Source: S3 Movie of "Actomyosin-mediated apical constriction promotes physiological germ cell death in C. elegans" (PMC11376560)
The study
The authors ask how germ cells are selected to die by physiological apoptosis in the gonad of adult C. elegans hermaphrodites, and test what actomyosin, ECT/RHO/ROCK and RAS/MAPK signalling do there. Germ cells in the pachytene region are syncytial: each connects on its apical side, through an opening called the rachis bridge, to a shared cytoplasmic core, the rachis.

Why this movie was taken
It is the wild-type example in laser-cutting experiments used to assess cortical tension, for comparison with an mpk-1b mutant. A 1-day-old adult, mounted on an agarose pad, expresses the non-muscle myosin NMY-2::GFP (single greyscale panel), which lines the apical surface and outlines the rachis bridges. A pulsed 355-nm UV laser (1,000 ms pulse) makes a point incision on the apical membrane between rachis bridges. Two frames are recorded before the incision and 60 after, at 1.33 frames per second; the printed clock runs from 0 to 45.75 s. No scale bar is visible in the frames supplied.

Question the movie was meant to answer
How, if at all, do the NMY-2::GFP signal and the surrounding apical surface change after a point incision, how fast, how far and in which direction?

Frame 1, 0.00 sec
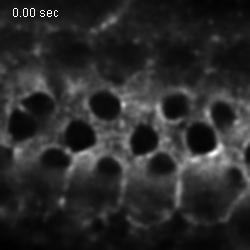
The frame shows the pachytene germline's inner, apical face, where germ cells open into their shared cytoplasmic core. Each dark, rounded hole is a rachis bridge, through which a germ cell exchanges cytoplasm with the rachis. NMY-2, the non-muscle myosin II heavy chain, lines the bridge rims and forms a mottled meshwork across the apical cortex between them. Below this sheet the focal plane cuts into germ cell bodies, where weaker NMY-2 follows the lateral partitions and rounded basal ends.

In germlines studied elsewhere, actomyosin around the rachis contracts in the plane of the sheet, which tends to close the bridges, and also pulls germ cell membranes toward the rachis; membrane tension opposes it, and losing myosin leaves the openings wider (PMC6224597). A static image cannot measure that tension. The laser will sever the cortex at one point: if it is under tension, the cut edges should spring apart, with initial speed reflecting tension relative to viscous drag.

The cortex is still intact here, before the incision. The bridges are open and mostly similar in size, and the meshwork between them is continuous. NMY-2 is uneven, with a strong crescent along one rim and bright spots elsewhere, so local contractility probably varies. Two openings at one end lie close together, separated by only a thin NMY-2-bearing strip.

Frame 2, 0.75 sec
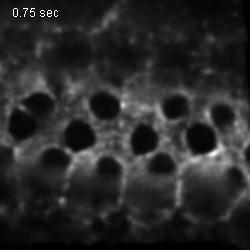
The apical cortex is holding steady. By the recording schedule this is the second and last frame before the incision, and no gap has opened in the NMY-2 meshwork. Each rachis bridge keeps its size, outline and neighbours, including the closely paired openings and their thin dividing strip. The strong NMY-2 crescent on one rim also persists. Slight softening of some rims and small changes in faint NMY-2 patches away from the bridges are within frame-to-frame variation. A small focus shift explains them better than myosin turnover, because NMY-2 at rachis bridges elsewhere exchanges with a half-time near 100 s (PMC6224597).

Stillness does not mean the cortex is slack: balanced pulling by rims and intervening cortex would look the same, as would a relaxed sheet. What this pair of frames provides is the baseline. Over 0.75 s, the bridges barely move relative to one another, so fast, directed displacement away from a cut would stand out against the cortex's spontaneous movement.

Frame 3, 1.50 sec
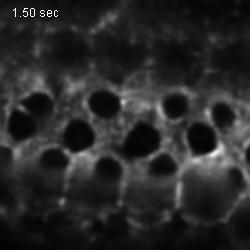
The apical cortex has been cut and has given way beside the central rachis bridge. The bridge's NMY-2 rim on the side facing the wide cortical patch is gone, and the opening now extends into that patch, so the teardrop-shaped hole is about half as long again as the original bridge and nearly twice its area. The incision probably landed next to this rim, so the gap and bridge appear as one hole. A dim fringe at its tip could be thinned cortex or bleached NMY-2::GFP.

Bleaching alone would not move intact structures, yet the bridge's opposite rim has shifted slightly away from the cut. Several neighbouring bridges also shift slightly outward, though barely beyond baseline jitter. This fits elastic recoil: actomyosin was pulling across the cut site, and the surrounding cortex retracts once that link is lost. Most of the opening is confined to one bridge, while distant bridges hold their shape. The 1-s pulse exceeds the 0.75-s clock step, so this first jump cannot give a reliable speed.

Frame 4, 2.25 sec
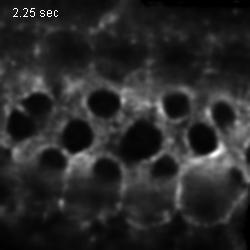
The severed cortex is still recoiling, and the pull now clearly reaches the neighbouring germ cells. The merged gap and central rachis bridge widen by roughly another tenth and lengthen slightly more, mostly toward the cut side and basally, so the teardrop becomes broader and rounder. The bridges around it move apart in opposite directions, each away from the opening. A whole-field shift or bleaching cannot produce that pattern, so the outward movement that was only tentative at 1.50 s is now firmer.

This widening step is smaller than the first, as expected if stored tension is dissipating against viscous drag, though the first step includes part of the laser pulse. The neighbours are displaced but keep nearly their original shapes, so the cortex seems to carry them along rather than tear them. The NMY-2 strip beside one lower neighbour looks narrower and sharper, probably compressed. The dim fringe persists at the cut side, with no NMY-2 ring there to suggest repair.

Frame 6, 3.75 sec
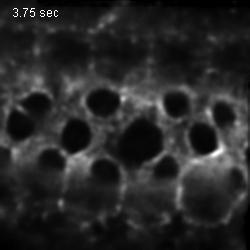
The cut cortex is still recoiling, but more slowly. Over 1.5 s the merged gap and central bridge widen by roughly another tenth, about what the previous 0.75 s step achieved alone. This deceleration fits an elastic actomyosin sheet using up its stored tension against viscous drag, although new load on the surrounding cortex could also be slowing it.

The opening grows mostly on the cut side and basally, between the two lower neighbours, which are pushed or drawn further apart. The upper and lateral neighbours also edge outward. The bridges one row beyond them follow on the cut side, by at least half as much as the adjacent bridge, while the outermost bridge on the crescent-bearing side barely moves. The cortex therefore transmits the release through the sheet, with some loss over distance. The nearest bridges on the cut side and below the opening look slightly narrower, suggesting that retracting cortex now squeezes them a little as well as carrying them.

The NMY-2 strip facing the lower neighbour stays continuous, straighter and more distinct, probably from compaction or reorientation rather than recruitment. The dim fringe remains, and no NMY-2 ring has gathered around the wound.

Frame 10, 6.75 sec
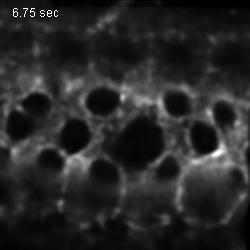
The cut cortex is approaching a new balance: it still yields outward, but now creeps rather than springs. The merged gap and central bridge widen by roughly another tenth, to about twice the original bridge's diameter, but over 3 s, twice as long as the previous similar gain took. Successive slowing fits a viscoelastic actomyosin sheet, with most stored tension released early and the remainder relaxing against drag and the resistance of the surrounding cortex.

The bridges above, beside and below the opening each shift further away from it, by several times their usual frame-to-frame jitter. The lower neighbour on the side away from the cut moves most and becomes smaller, so it is being squeezed as well as carried. Bridges one row farther out follow too: by now the paired openings and the outermost bridge on the other flank have each moved about half as far as the bridge between them and the wound. The release therefore spreads through the sheet and weakens with distance. The dim fringe on the cut side broadens toward the adjacent bridge, probably as weakened cortex stretches and thins; bleaching alone is less likely to make it spread, although a slight tilt out of focus could contribute.

The NMY-2 strip beside the lower neighbour remains continuous without obvious brightening. No NMY-2 ring has formed and the gap is not narrowing, so passive recoil still dominates over any active closure.

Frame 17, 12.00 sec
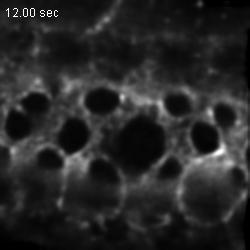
The cut apical cortex is still creeping open, but much more slowly. Over 5.25 s, longer than all the earlier post-cut recoil shown, the merged gap and central bridge gain about 8% in mean diameter, at less than half the rate of the preceding 3 s. They become slightly rounder and extend basally, between the two lower neighbours. The bridges on either side keep moving apart by a small amount, in opposite directions, which a whole-field drift would not produce. The closely paired bridges farther away also edge outward, so the residual strain keeps spreading beyond the nearest neighbours.

Fast recoil followed by a long slow tail fits a viscoelastic actomyosin sheet whose released tension is increasingly carried by the surrounding cortex, but balance has not yet been reached. The NMY-2 strip along the lower neighbour remains straight and continuous, probably as a load-bearing edge, while that neighbour becomes smaller and more triangular as cortex moves against it. The dim fringe persists on the cut side. No NMY-2 ring has formed and the gap is not shrinking, so repair is not evident after about 11 s.

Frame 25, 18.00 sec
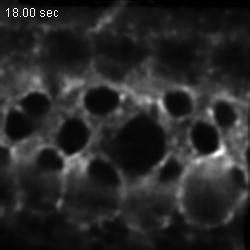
The cortex around the wound has almost stopped recoiling. Over 6 s the surrounding bridges shift by only a fraction of what they did in the previous interval: the bridge beside the cut and the lower neighbour away from it still edge outward, while the others stay close to frame-to-frame jitter. The merged gap gains only 1 to 2% in mean diameter, so released tension is now nearly balanced by the surrounding sheet. The opposite rim of the central bridge stays almost in place.

The dark opening has a more angular corner in the fringe toward the cut-side bridge, but this corner wavers between frames while NMY-2 signal in the fringe stays at the same low level. That is better explained by a shifting cortical remnant or slight focus changes than by progressive tearing. Some germ cell outlines below the apical sheet soften over the same interval, which also points to focus.

The strong NMY-2 crescent on the lateral neighbour persists from before the cut, so it is not a wound response. NMY-2 still shows no ring around the opening, and the gap is not closing about 17 s after the cut.

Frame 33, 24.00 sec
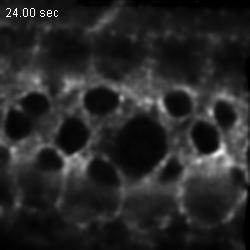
The cut cortex has not quite come to rest: over 6 s it yields a little more. The merged gap gains about 3 to 4% in mean diameter, mainly at its basal edge, between the two lower neighbours, and at the rim opposite the cut. Most surrounding bridges move less than in the first seconds and stay near frame-to-frame jitter, but the lower neighbour away from the cut is carried slightly further out and narrows again, to roughly three quarters of its original area. Such slow creep fits actomyosin cortex that keeps relaxing under load after the elastic recoil is spent; slow fading of NMY-2::GFP at the edge could exaggerate it, but would not move or narrow a neighbouring bridge.

The opening becomes rounder because its angular cut-side corner recedes: faint NMY-2 signal occupies part of the fringe that looked empty at 18 s. The edge there is reversible, from a shifting remnant of cortex or a small focus change, and this is too slight and one-sided to call closure.

The NMY-2 strip beside the lower neighbour remains straight and continuous, without clear brightening. No NMY-2 ring encircles the gap about 23 s after the cut.

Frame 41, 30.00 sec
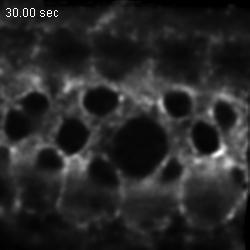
The apical cortex is very close to a new mechanical balance. Over 6 s the surrounding bridges hold their positions and shapes to within or just above frame-to-frame jitter, and the merged gap becomes only marginally larger and rounder, by roughly 1 to 3% in mean diameter. That remaining creep is mainly along its cut-side and basal edges. The fringe keeps its faint NMY-2 signal while its edge still wavers, which supports a fluctuating cortical remnant or slight focus shifts over progressive tearing or the start of closure.

The rounded outline is what roughly even tension around the gap would produce, though shape alone cannot prove it. The NMY-2 strip beside the lower neighbour stays straight and continuous, and the crescent present before the cut shows no sustained gain. About 29 s after the cut, NMY-2 has built no ring around the gap and the opening has not shrunk, so the cortex shows no sign yet of actively contracting the wound shut.

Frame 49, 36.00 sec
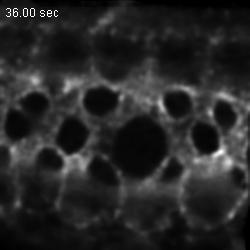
The apical cortex holds its balance, with almost no further recoil and no closure. Over 6 s the merged gap keeps essentially the same width and round outline, and the surrounding bridges keep their spacing and shapes to within frame-to-frame jitter. The gap therefore remains open at a plateau, where residual pull in the cortex is probably matched by elastic resistance of the surrounding sheet. The distance the cortex has opened reflects tension relative to that resistance, whereas the early speed reflects tension relative to drag.

NMY-2 shows no sustained redistribution toward the gap. Instead, the rims farthest from the cells seen in profile continue a slow brightening on two bridges of the crescent-bearing flank; the outermost one is now about 60% brighter than before the cut. The inner bridge's opposite rim, facing the wound, has meanwhile lost about a third of its signal, and the pre-cut crescent fades slightly. Opposite trends on two sides of one bridge fit a gradual tilt of the sheet through the focal plane at least as well as myosin moving between rims. The strip beside the lower neighbour stays continuous without gaining signal. About 35 s after the cut, an active repair response is still not evident, although a slower one could begin after this window.

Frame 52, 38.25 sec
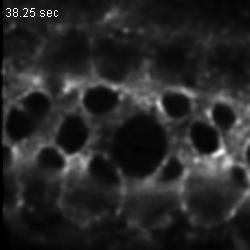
The cut cortex stays at its plateau while the animal or its gonad moves slightly: the merged gap neither widens nor closes, and its rounded outline is unchanged to within frame-to-frame jitter. The bridges bordering it keep their shapes. Bridges on both flanks sit slightly closer together at the end of the interval, but the shift grows with distance from the gap and is shared by tissue outside the bridge-bearing sheet. It is therefore a brief deformation or movement of the whole field rather than contraction around the wound. The framing shifts at the same moment, and a bridge visible at the edge before the cut comes back into view.

The upper rim of the outermost bridge on the crescent-bearing flank dims abruptly with this movement, and the thin NMY-2 strip between the closely paired bridges looks more distinct while outlines of some germ cell bodies soften. Changes this quick fit a focus shift better than new myosin. The strip beside the lower neighbour and the pre-cut crescent persist, and NMY-2 forms no ring around the gap. About 37 s after the cut, the balance of residual tension and resistance inferred earlier still holds.

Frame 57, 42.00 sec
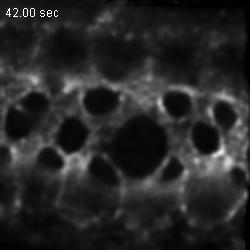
The cut apical cortex stays at its plateau about 41 s after the incision. The merged gap keeps its width and rounded outline, and the neighbouring bridges hold their shapes to within frame-to-frame jitter. The outer bridges on both flanks return slightly outward, and tissue outside the bridge-bearing sheet returns with them, so the small inward shift noted at 38.25 s was a passing movement of the field, not the start of contraction.

NMY-2 along the upper rim of the outermost bridge on the crescent-bearing side recovers from its dip at 38.25 s to about its 36 s level, while the pre-cut crescent nearby dims a little. The quick loss and return fit a focus shift during that movement. The slower brightening of this rim that preceded it could still be local myosin turnover or a gradual tilt. Neither change faces the wound. The strip beside the lower neighbour remains continuous without brightening, and no NMY-2 ring surrounds the gap, so the cortex still shows no active closure.

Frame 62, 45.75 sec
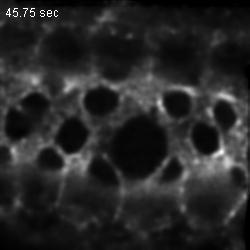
The cut apical cortex ends the recording at its plateau, still open and not closing about 44 s after the incision. The merged gap keeps its size and rounded outline, and the surrounding bridges hold their positions and shapes to within frame-to-frame jitter. A small dim notch between the gap and an upper neighbour comes and goes, so it is not new tearing. Some germ cell partitions below look more continuous, probably from a slight focus change. The NMY-2 strips beside the lower neighbours remain intact, and no NMY-2 ring surrounds the gap.

Over the whole movie, the cortex opened fastest around the cut, slowed within seconds and reached about four fifths of its final opening by 12 s. The rest came as slow creep that faded into a plateau after about 30 s, and nearby bridges were carried outward. This fits a wild-type actomyosin sheet under tension, relaxing viscoelastically without visible repair. One cut cannot separate tension from drag or stiffness; comparison with mpk-1b needs initial recoil speeds from many germlines.

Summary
Pachytene germ cells open into the rachis through bridges set in a continuous apical cortex. NMY-2 lines the bridge rims and the meshwork between them; in germlines studied elsewhere, its contraction tends to close the bridges and is opposed by membrane tension (PMC6224597). The uncut cortex held still at 0 and 0.75 s. By 1.50 s the incision had severed the rim of the central bridge, so wound and bridge became one opening. The surrounding cortex recoiled outward, fastest at first, carrying neighbouring bridges away and, from 3.75 s, squeezing some of them. Recoil slowed to a creep by 6.75 s, had completed about four fifths of its extent by 12 s, and faded into a plateau after about 30 s. The gap became rounder and stayed open to 45.75 s without an NMY-2 ring or closure. This fits a tensed actomyosin sheet relaxing viscoelastically until the surrounding cortex balances the remaining load. A laser bubble pushing outward could have contributed briefly, but would not easily explain many seconds of slowing creep.

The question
The movie answers this clearly in outline and partly in numbers. NMY-2 signal is lost at the cut (1.50 s) and does not accumulate around the gap later; NMY-2 at rachis bridges elsewhere exchanges with a half-time near 100 s (PMC6224597), so a slow response could be missed. The cortex retracts outward on all sides, though unequally. The opening's mean diameter is about 1.4 times the original bridge's at 1.50 s, 1.6 at 2.25 s, 2.0 at 6.75 s, 2.2 at 12 s and 2.4 at 45.75 s. About 44% of the gain is done by 2.25 s and half by 3 s. Adjacent bridges move about 0.15 to 0.25 of their own diameter, but the lower neighbour away from the cut moves about 0.6 and loses a quarter of its area. Initial speed is poorly resolved because the 1-s pulse spans a frame, and distances lack a scale. In the companion mpk-1b movie the gap spreads across several cells, but cell layout and signal fading differ, so one germline of each cannot establish a difference in tension.

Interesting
1. The opening is lopsided. Point cuts between bridges elsewhere opened uniformly (PMC6224597), but here the lower neighbour away from the cut moves farthest, and the adjacent bridge on the cut side moves about 1.6 times as far as its counterpart opposite. The paired bridges beyond it still shift by about a sixth of a diameter. Loss of one bridge's rim, cut position or unequal stiffness could explain this (movement fairly sure, cause unsure). Cuts in different orientations, with displacement maps, would test it.

2. NMY-2 strips facing the two lower neighbours become straight and distinct while those bridges turn angular. They may be load-bearing edges that help arrest recoil (shape change sure, role a guess). Actin imaging and a second cut through a strip would test this.

3. Upper rims of two bridges on the crescent-bearing side brighten gradually, by about 45% and 80% by the end, facing away from the wound. Wound-facing rims of the two upper neighbours lose over a third of their signal, more than the roughly 10 to 25% fading on most other rims. Stretch could dilute NMY-2 near the wound and altered tension could draw it elsewhere, but a tilt of the sheet through focus is equally plausible (change sure, cause low confidence). Z-stacks with a membrane marker, uncut controls and ROCK inhibition would separate these.

